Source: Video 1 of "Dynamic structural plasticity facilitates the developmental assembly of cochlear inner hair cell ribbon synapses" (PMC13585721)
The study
The authors use live imaging of short-term organotypic cultures of the neonatal mouse organ of Corti to study how synapses develop between cochlear inner hair cells and spiral ganglion neurons (SGNs), the nerve cells that contact them.

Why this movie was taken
It is part of the description of the culture and of the mouse line used to mark single SGNs. The tissue is from an Ai14-Neurog1-PSD mouse, taken at postnatal day 5 and kept 2 days in vitro; no drug treatment is stated. A small, sparse subset of SGNs expresses tdTomato (magenta here), which fills the cytosol and shows the shape of single fibres and their endings. Hair cells and synaptic proteins are not shown. The paper says both type I and type II SGN fibres are present, but the frames do not label which is which. Single panel; one frame every 15 min, clock (h:min) from 00:00 to 11:45. Scale bar 25 µm.

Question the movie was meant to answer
Do the labelled fibres and their endings change in shape or extent over about 12 h in culture, and if so, where and how?

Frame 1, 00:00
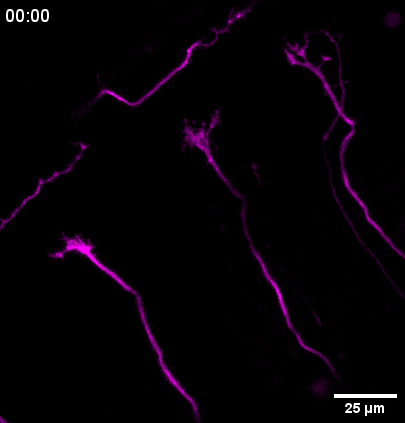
Spiral ganglion neurons carry sound information from the cochlea to the brain, and here their peripheral fibres end within a neonatal organ of Corti. From other work, a type I fibre runs radially to an inner hair cell, where glutamate released at ribbon synapses excites it. The rarer type II fibres pass beyond to the outer hair cells, where they turn and run spirally. In fixed mouse cochleae, type I endings average about ten branches at postnatal day 4 and fewer than four at day 8 (PMC7418533), on the way to contacting one inner hair cell. This tissue, at postnatal day 5 plus 2 days in vitro, falls within that steep refinement, and the movie asks whether the endings are still remodelling.

At the start, the endings look immature: three thick, smooth, roughly parallel fibres, probably type I, each open into a branched terminal up to about 15 µm across, fringed with short filopodium-like processes. A thinner fibre crosses one of them and loops around its arbor (the third arbor); a much fainter fibre with a blunt end lies beside the middle shaft. Beyond these terminals, two fibres run at a steep angle to the others, one of them beaded; they are probably type II, though no marker confirms it. The main shafts are continuous and unfragmented, so the neurons appear healthy. Hair cells are unlabelled, so contacts can only be inferred, and one frame cannot show whether the processes are growing or retracting.

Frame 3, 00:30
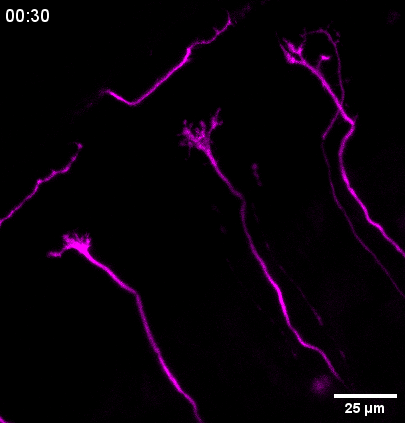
The endings are already remodelling within half an hour while the shafts that carry them hold their course, so the clearest motility is at the terminals. The middle terminal keeps its overall footprint and a fine process now points back along its fibre. Its fuzzy fringe also resolves into finger-like processes, but tdTomato signal rises by almost half across all fibres, so some of these fingers may simply have become visible. The brightest terminal's fringe becomes shorter and blunter despite the stronger signal, and the third arbor puts out a thin new process at its tip. Change this fast, over a few micrometres, fits actin-driven filopodia that probe nearby surfaces, probably of hair or supporting cells, with no net growth or pruning yet.

The two steeply angled fibres change too: the beaded one loses the small fork at its tip and ends in a knob, and the other's wavy distal stretch straightens as its far end dims. Because every other structure brightens, these losses are probably real withdrawal or movement of thin tips out of the focal plane.

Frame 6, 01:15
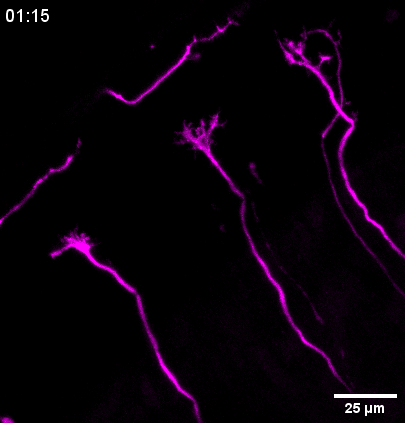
The fibres keep swapping fine processes without changing their overall reach, so growth and withdrawal are roughly balanced. The middle terminal holds its footprint while its fringe is reshuffled, and one branch gains a side twig. The brightest terminal becomes spikier, yet its side branch shortens by about 2 µm early and stays blunt, so neighbouring branches of one arbor are regulated locally. On the third arbor, a short shaft branch spreads from a hook into a lasting T-shaped tip, perhaps where it meets a surface that supports adhesion.

Motility is not confined to terminals. The unbeaded steep fibre gradually extends a faint side process mid-shaft. Near its far end it also puts out a blunt new process, about 6 µm long by 00:45-01:00 and partly drawn back by 01:15, beside an older stretch that has gone dim and is probably out of focus. A new tip therefore seems to be starting from the same fibre. The beaded fibre's end thins to a faint thread beyond a new swelling, as if cytoplasm were drawing back, although the thread still reaches about as far as before.

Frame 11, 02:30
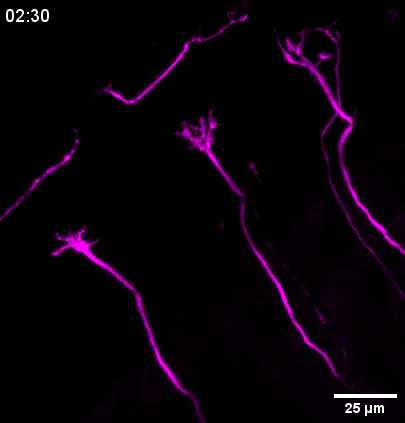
The terminals are turning over their processes faster than they change size, and two arbors now shift from many short filopodia to fewer, better-defined branches. The brightest terminal replaces most of its dense fringe with several longer, separate processes, mainly in the last half hour, and the third arbor's tip cluster opens into slender branches. This could be selective stabilisation of some filopodia, or just one phase of ongoing exploration. The middle terminal keeps its footprint, and the T-shaped branch persists but becomes more compact.

The steep fibres are exploring as well. The unbeaded one loses its mid-shaft side process while its new far tip advances about 5 µm, beside a curled twig and the still-dim older stretch. The beaded fibre's thread lengthens by about 4 µm and gains a bead, so the earlier suggestion of cytoplasm drawing back now looks wrong.

Wavy stretches of the thick shafts straighten while their terminals stay put, probably through axonal tension or slight tissue movement.

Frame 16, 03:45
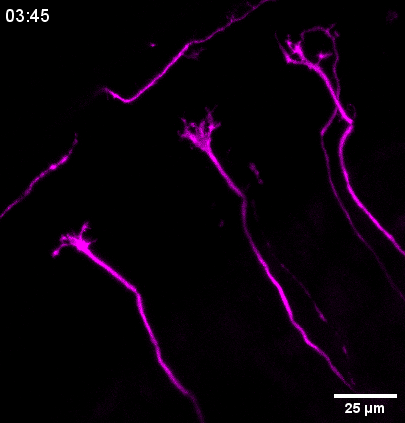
The unbeaded steep fibre is now clearly elongating, while the branched terminals rearrange without expanding. Its far tip gains about 8 µm in the first half hour, reaches the edge of the imaged field and then continues out of view, so total growth is unknown. The lengthened distal stretch still bears fine twigs. This looks like growth-cone-driven extension, though straightening may add some length. My earlier view that growth and withdrawal balance therefore holds for the arbors but not for this fibre. From about 03:15 it also spreads a faint, veil-like process at its mid-shaft bend, so it probes sideways too.

The brightest terminal thins its fringe: its shaft-facing process shortens, while two remaining branches acquire knobbed ends, perhaps where they adhere. The middle terminal and the T-shaped branch persist, and the third arbor's slender tip branches condense into a thicker cluster, which argues against steady simplification everywhere. A fine process curls from that arbor's shaft bend.

The beaded fibre's swellings redistribute, with little change in reach.

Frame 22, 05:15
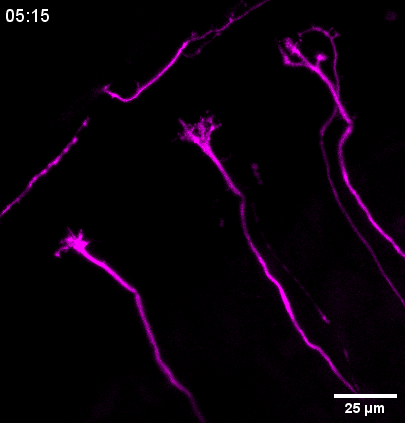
The beaded steep fibre now advances too, so elongation is not unique to its unbeaded neighbour. Its tip gains about 8 µm, nearly all after 04:15: a faint bead appears ahead of it around 04:30, and by 05:15 a continuous beaded process reaches that point. Probably a thread too thin to resolve went first and cytoplasm then filled it. The large swellings give way to smaller, more evenly spaced beads, which fits redistribution of cytoplasm, and I see no fragmentation to suggest degeneration.

The unbeaded fibre's veil resolves into a slender side process that runs beside the distal shaft, perhaps a young collateral.

The arbors still rearrange in place. The brightest terminal's upright branch lengthens briefly, bends at its tip by 04:30, then shortens, while fine spikes return around the crown. Its neighbour keeps its reach but loses much of its knob, so a knobbed end does not reliably mark stable adhesion. The third arbor shortens its long fine process and its T-shaped branch becomes a compact knob; the middle terminal keeps its footprint.

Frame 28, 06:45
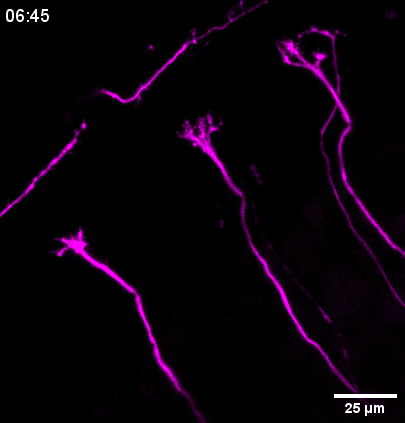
The unbeaded steep fibre loses most of the slender side process I had suggested might be a young collateral: its outer part fades and its base thins to a barely visible arc, so it has not consolidated. Short spikes appear at the bend beside it, while the distal shaft and its fine twigs persist. The beaded fibre's tip also ends about 2 µm short of its earlier reach, capped by a bead on a thicker, unbroken shaft. Its advance was therefore partly reversible, although a thread too thin to resolve could still extend ahead.

The arbors keep remodelling within stable footprints. The brightest terminal's upright branch briefly puts out a side twig around 05:30 and loses it; by 06:45 much of the dense fringe has given way to a few separate spikes, including a longer outward one. The middle terminal pulls its crown in by about 3 µm around 06:00 and recovers most of it, loses its long lateral spike and divides into distinct fingers. The third arbor's compact knob spreads back into a T, so that branch site is durable while its tip stays plastic, perhaps because adhesion holds its base.

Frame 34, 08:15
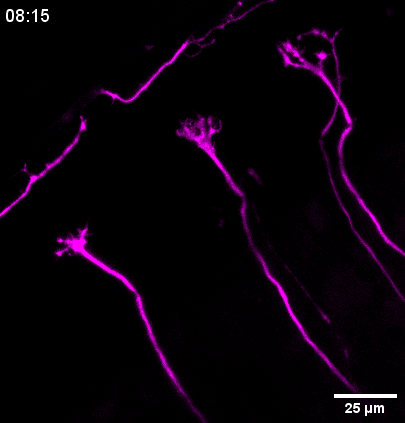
Both steep fibres now send out side processes while their main shafts stay in place, so lateral sprouting joins tip growth as a way of exploring. On the beaded fibre a mid-shaft swelling, a short stub and a faint thread appear together at 07:00, where 06:45 shows none of them. The process then thickens and branches, reaching roughly 6 µm by 08:15. Cytoplasm, and probably cytoskeletal material, seems to gather as the branch emerges, not clearly before it. Its tip also sends a 4-5 µm thread forward at 08:00, cut back to about 2 µm by 08:15, so the earlier shortening was not lasting retraction but the new reach is not held either.

At the unbeaded fibre's bend, the thin arc left by the earlier side process refills from about 07:45 into a looping process about 15 µm long along its curve. A process that looks lost can therefore survive as a thread near the detection limit and be used again.

The arbors still rearrange in place. The middle terminal's fingers give way to rounded, ring-like outlines, perhaps curled processes or thin-walled veils. The brightest terminal's upright branch curls, forks, then extends again, while two lateral processes persist with knobbed ends. The third arbor's T becomes compact again.

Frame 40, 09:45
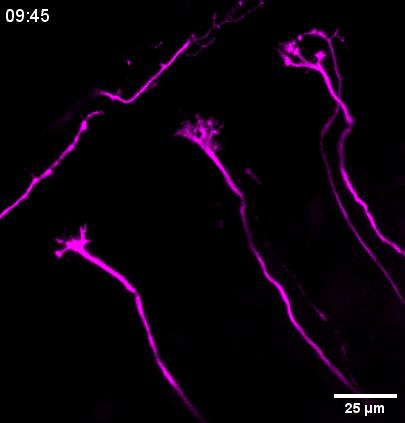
The beaded steep fibre resumes its advance by turning, and two tip processes compete before it does. By 09:15 its tip bears one thin process pointing straight ahead and another bending toward the unbeaded fibre; both persist at 09:30, then the straight one shrinks to a stub while the bent one thickens to roughly 7-8 µm at 09:45. This looks like one filopodium being filled at the other's expense, probably steered by a local surface cue or by its neighbour. Its mid-shaft twig meanwhile shrinks to a thin spike. The unbeaded fibre keeps its looping process and adds short side processes along its shaft. Its far end, which had run out of view, comes back into the imaged field by 09:45 and is dimmer, so it is probably drawing back.

At the third arbor, the thin fibre's loop thickens until it appears to join the tip cluster. This could be cytoplasm filling a stable process, but overlap in depth cannot be excluded. The arbor's own branches separate more clearly, while the compact T persists.

The middle terminal's rings largely open into branching fingers, with one ring at its base by 09:45, which favours transient curling or veils. The brightest terminal's upright branch narrows and forks at its tip; its lower lateral knob outlasts the upper one.

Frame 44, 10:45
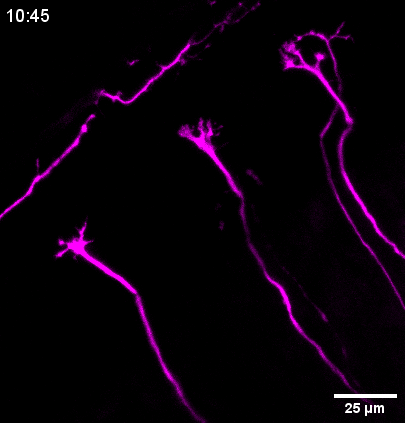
The two steep fibres now probe each other's space, yet neither holds a link. The beaded fibre gives up much of its turn: the curved process thins around 10:15, and a shorter, knob-ended tip lies about 4 µm short of its earlier reach. At the same time the unbeaded fibre sends fine processes toward it, one thread coming within about 2 µm of the beaded tip at 10:15 and another reaching past it at 10:45. Mutual contact followed by withdrawal is possible, but the threads may lie at different depths. The beaded fibre's mid-shaft twig regrows to about 11 µm at 10:15 and is still about 8 µm long at 10:45, so that site sprouts repeatedly. The unbeaded fibre's far end draws back further, to about 6 µm short of where it had left the field, and much of its looping process fades.

The middle terminal starts to shrink. Its crown covers about a quarter less area than at 09:45, the basal ring opens, the remaining fingers thicken and the base brightens, which fits processes withdrawing into the parent fibre.

At the third arbor, the thin fibre lengthens its two apical twigs by a few micrometres while its loop thins, weakening the case for a consolidating join. The compact T persists. The brightest terminal's upright branch sharpens and extends; its upper knob returns while the lower tapers.

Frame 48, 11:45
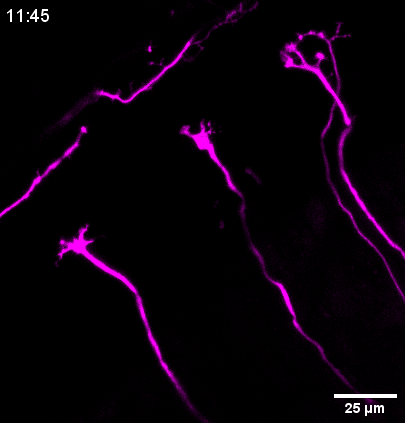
The middle terminal is withdrawing, the largest change any arbor has shown. Its crown loses about another quarter of its area, its base balloons and brightens, and the side processes break up into separate beads. Its shaft becomes wavy and its lower stretch dims by about a quarter, while the brightest terminal's shaft keeps its signal and the third arbor's nearly does, so a general loss of focus or bleaching is unlikely. Branches being drawn back into the base would explain the swelling; the beading and waviness could also be early local stress or degeneration, and the movie ends before this resolves.

The beaded steep fibre retracts as well. Its tip thread shortens stepwise and is gone by 11:30, so the shaft ends at the former subterminal bead, about 6 µm back. The shaft behind it stays continuous but becomes thinner and more uneven, and its mid-shaft twig shrinks to a nub. The unbeaded fibre withdraws the last thread it had sent toward that tip, while its own far end holds its shortened position.

The brightest terminal's upright branch shortens and thickens, while a curled thread appears from its lower lateral process. The third arbor's tip compacts into two lobes and its T stays knob-like.

Over nearly 12 h, then, two arbors remodel within stable territories, the middle one shrinks at the end, and both steep fibres finish beyond their starting points but short of their furthest reach.

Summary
Spiral ganglion neurons receive hair-cell input through peripheral endings that, from other work, lose most of their branches between postnatal days 4 and 8 (PMC7418533). tdTomato shows these living endings exploring continuously, probably through actin-driven filopodia. From 00:30, three branched terminals, probably type I, exchange fine processes while their shafts and territories persist. By 02:30 two arbors trade dense filopodia for fewer, better-defined branches, but fringes, veils and ring-like outlines return later, so simplification is not steady. The exception is the middle terminal: after about 10:00 its crown loses nearly half its area, its base swells and some of its side processes break into beads.

Two steep fibres, possibly type II, change reach more. The beaded one advances about 8 µm by 05:15, turns by 09:45 and retracts by 11:45, finishing about 5-7 µm beyond its start. The unbeaded one starts a new tip process at about 00:45 and extends it out of view by 03:30. Its end returns to view by 09:45 and draws back about 6 µm, finishing roughly 10 µm beyond where the new process stood at 00:45. A dim older stretch lies beside this process from the start and is probably a separate strand.

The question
Yes: the fibres and endings change shape throughout, mostly at terminals and also along the steep shafts. Comparing 00:00, 02:30 and 09:45 shows arbors reshaped within roughly stable territories; 11:45 shows the middle one reduced. Frames 05:15, 09:45 and 11:45 show the beaded fibre's advance, turn and retraction, and 02:30, 03:45 and 10:45 the unbeaded fibre's outgrowth and partial withdrawal. The thin fibre's apical twigs lengthen by about 5 µm between 05:15 and 11:45. The blunt-ended faint fibre beside the middle shaft stays fixed within about 1 µm after the first hours, so these changes are not tissue drift.

The movie answers clearly where and how shape changes. Extent is less certain for thin tips, because signal rises across all fibres in the first hour and focus and the field edge limit tip positions. Without hair-cell or synaptic labels, it cannot link remodelling to contact, synapse formation or fibre type.

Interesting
First, some shaft sites sprout repeatedly. The beaded fibre's mid-shaft site swells and sprouts together at 07:00, nearly loses its twig by 09:45, regrows it to about 11 µm at 10:15 and leaves a nub at 11:45. At the unbeaded fibre's bend, a side process thins to a faint arc around 06:45 and refills from 07:45. Local cytoskeletal or adhesive hotspots could explain this. I am fairly confident of the recurrence, not the cause. Imaging actin and microtubule tips would test it.

Second, the steep fibres probe toward each other. The beaded tip keeps one of two competing processes and bends toward the unbeaded fibre at 09:30-09:45; the unbeaded fibre then sends threads to within about 2 µm at 10:15-10:45, and both withdraw. Contact repulsion would fit, but overlap in depth or coincidence would too. Confidence is low to moderate; fast z-stacks with a membrane label would help.

Third, the middle terminal's withdrawal bears on an open question: whether refining branches retract into the parent fibre or fragment and are shed (PMC7418533). A filling base suggests retraction, and beaded side processes suggest some fragmentation. Its dimmer, wavy shaft also allows early stress in culture. Confidence in the shrinkage is high, in the cause low; calcium imaging and longer follow-up would separate these.

Isolated tdTomato spots beside the unbeaded fibre recur at nearly the same place from 01:15 onward, along a faint band parallel to it. They are probably processes of another fibre that rise into focus, more likely than shed fragments.

